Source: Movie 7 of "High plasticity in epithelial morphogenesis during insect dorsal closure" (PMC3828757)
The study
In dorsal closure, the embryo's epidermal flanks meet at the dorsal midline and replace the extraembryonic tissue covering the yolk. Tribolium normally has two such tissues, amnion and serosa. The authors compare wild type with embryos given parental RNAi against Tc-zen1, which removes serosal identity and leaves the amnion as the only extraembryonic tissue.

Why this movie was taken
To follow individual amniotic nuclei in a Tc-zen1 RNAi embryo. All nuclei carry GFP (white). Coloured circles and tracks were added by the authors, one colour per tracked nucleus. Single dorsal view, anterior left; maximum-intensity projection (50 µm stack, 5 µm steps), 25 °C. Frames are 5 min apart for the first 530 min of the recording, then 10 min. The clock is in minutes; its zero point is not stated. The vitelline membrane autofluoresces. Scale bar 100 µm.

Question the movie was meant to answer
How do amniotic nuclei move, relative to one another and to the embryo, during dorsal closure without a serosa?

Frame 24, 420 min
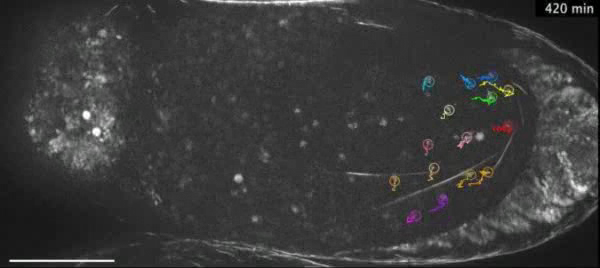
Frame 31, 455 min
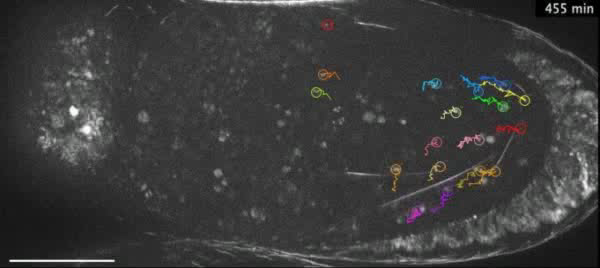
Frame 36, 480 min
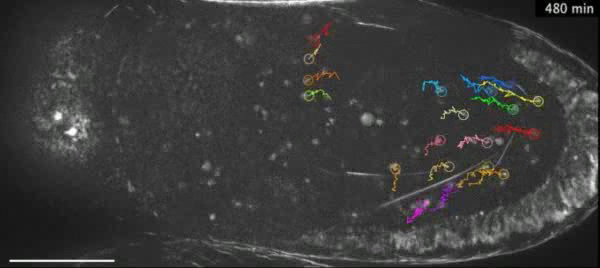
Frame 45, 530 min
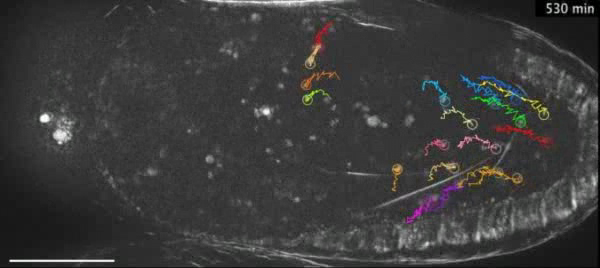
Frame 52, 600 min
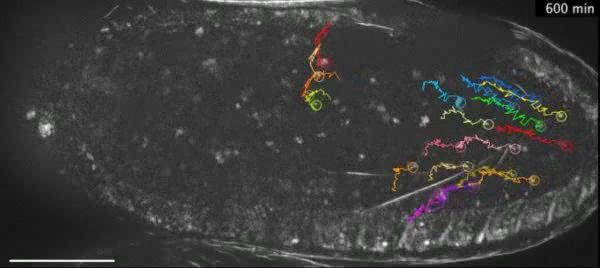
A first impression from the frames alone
Surviving amniotic nuclei return almost to their starting position along the body axis and to about their original lengthwise spacing. SEEN: in the contact sheets the pink pair, the cyan nucleus and one blue nucleus travel tailward, turn, and come back to within roughly 5 µm of their axial position at about 380 min. The cyan and blue nuclei end about 30-45 µm nearer the midline; the pink pair's tracks are nearly closed loops. By eye against the scale bar, the spacing of the pink pair goes from about 33 µm early, to about 50 µm near 600-640 min, and back to about 27-30 µm. INFERENCE: the late 'bunching' is mainly the undoing of earlier stretch, not compaction below the starting state. The lengthwise strain looks largely recoverable while the transverse strain is permanent. An epithelium that stays elastic along one axis for about 6 h but remodels along the other would be unusual, because junction and cortex turnover normally relax strain much sooner. Alternatively, a continuing external load was applied and then removed.

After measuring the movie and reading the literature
Amnion nuclei travel tailward, then come back
In one beetle embryo lacking its outer membrane, four of eight measured nuclei of the remaining membrane drift 35-53 micrometres towards the tail and then return almost to where tracking began, partly because the whole back of the embryo shifts forward and not, as far as can be tested here, because the membrane springs back.

No test of mechanism is possible here: there are no cell outlines, cuts or second dorsal embryo of this kind. What follows is about movement.

The first reader saw a real path. Subtracting the untracked twin movie isolates the authors' circles. Four of eight measured amniotic nuclei travel 35-53 µm tailward from 380 min, turn, and by 850 min lie within about 5 µm of their axial start; two of the four also shift 32-47 µm towards the midline. The other four had returned 0-78% when last seen. Of five neighbour pairs, two reverse their stretch fully (33 to 53 to 29 µm; 42 to 56 to 38 µm), one partly, and two not by the time one member was lost. Static egg membrane moves about a pixel, so drift is not the cause.

Elastic memory is much weaker. The reference instant is arbitrary: 4 of 4 early nuclei measured were flowing headward before 380 min, and one of two pairs had halved its spacing. Lengthwise stretch passes below its start (0.91), still falling, and the area enclosed by the four survivors drops to 35%. The late bunching thus reverses the stretch but is also strong compaction.

Much of the return is shared. In six of six regions of amnion and flank, the largest headward step falls in the same half hour, 740-770 min, and five of five posterior flank nuclei turn headward. This fits the anteriorward shift that the authors attribute to body flexure. But it is not the whole return. Between 620 and 710 min the posterior amnion moves headward while the adjacent flank still moves tailward; three of three flank spacings stay expanded; and only one of four lower-flank nuclei regains its start. Contraction, rearrangement, cell loss or unloading of the amnion must contribute, and positions cannot say which. These counter-measurements are why I do not exclude recoil.

The source paper contains much of this: Fig. 2G3 draws the hooked path and Fig. S1F shows almost purely transverse net displacement for most nuclei. Figs 1, 3, 6 and S2 add apoptosis, cell shape and flexure but no axial loop. The spacing loop of these nuclei was not found plotted. Neither WT movie shows a comparable return by eye, and the other Tc-zen1 embryo ends too early. Solid behaviour lasting hours is already reported for fly amnioserosa. What remains new is small: two pairs of nuclei in one embryo, stretching and shortening beside a flank that stays lengthened.

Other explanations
1. Elastic recoil to a stored axial length: about 7%. For: 2 of 2 pairs followed to 850 min end at 0.88-0.91 of their 380-min spacing, and the amnion moves back before the flank. Against: the reference was mid-deformation, the value is still falling, and half the later return is shared with the flank. External load applied then removed looks the same.
2. Start frame and survivorship make the match so exact (compatible with the best account): about 65%. For: the 4 lost nuclei returned 0-78%, less the earlier they were lost. Against: two separate pairs both close to about 12%.
3. Pure ride on the flank: about 10%. For: synchronous shift. Against: 3 of 3 flank spacings unrecovered and opposite directions at 620-710 min.
4. Drift or splice: under 2%.
5. Foreshortening near the pole as main cause: about 5%; it would shorten tailward spacing, opposite to the effect, though part of the transverse change may be geometric.
6. Authors' late tracking errors: about 10%; untracked strip also moves headward.

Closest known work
Nearest: PMC3828757 (source, opened): same nuclei, hooked path, nearly transverse net vectors, global anterior shift. Left as new: the spacing time course of 2 pairs (stretch about 1.4-fold, then shortening) beside 3 flank spacings that do not recover.
PMC10775355 (opened, passages): Drosophila amnioserosa stays solid without neighbour exchange over hours of closure, which undercuts the claim that such behaviour is unusual; it concerns shrinkage with changing preferred perimeter, not an axial loop.
PMC4786423 (opened, passages): beetle amnion-serosa bilayer, serosa-driven withdrawal; no such loop in the passages read.
PMC11274815 (opened, passages): Tc-zen1 dilution series, earlier stages.
PMC7645651 (not opened, abstract only): solid/fluid regions in Tribolium serosa epiboly; different tissue and stage.

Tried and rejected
First circle tracker followed trails, replaced. Drift rejected. Pure ride on the flank rejected. 380 min as a rest length rejected. My earlier statement that the flank barely moves was too strong: in a check its net patch motion from 650 to 850 min is mostly -8 to +6 px with outliers to -22, because tailward then headward motion partly cancel. A check patch tracking also underestimates the tracked blue nucleus and is qualitative. Movie 5 could not test repetition. Neighbour exchange and cell length are untestable without outlines.

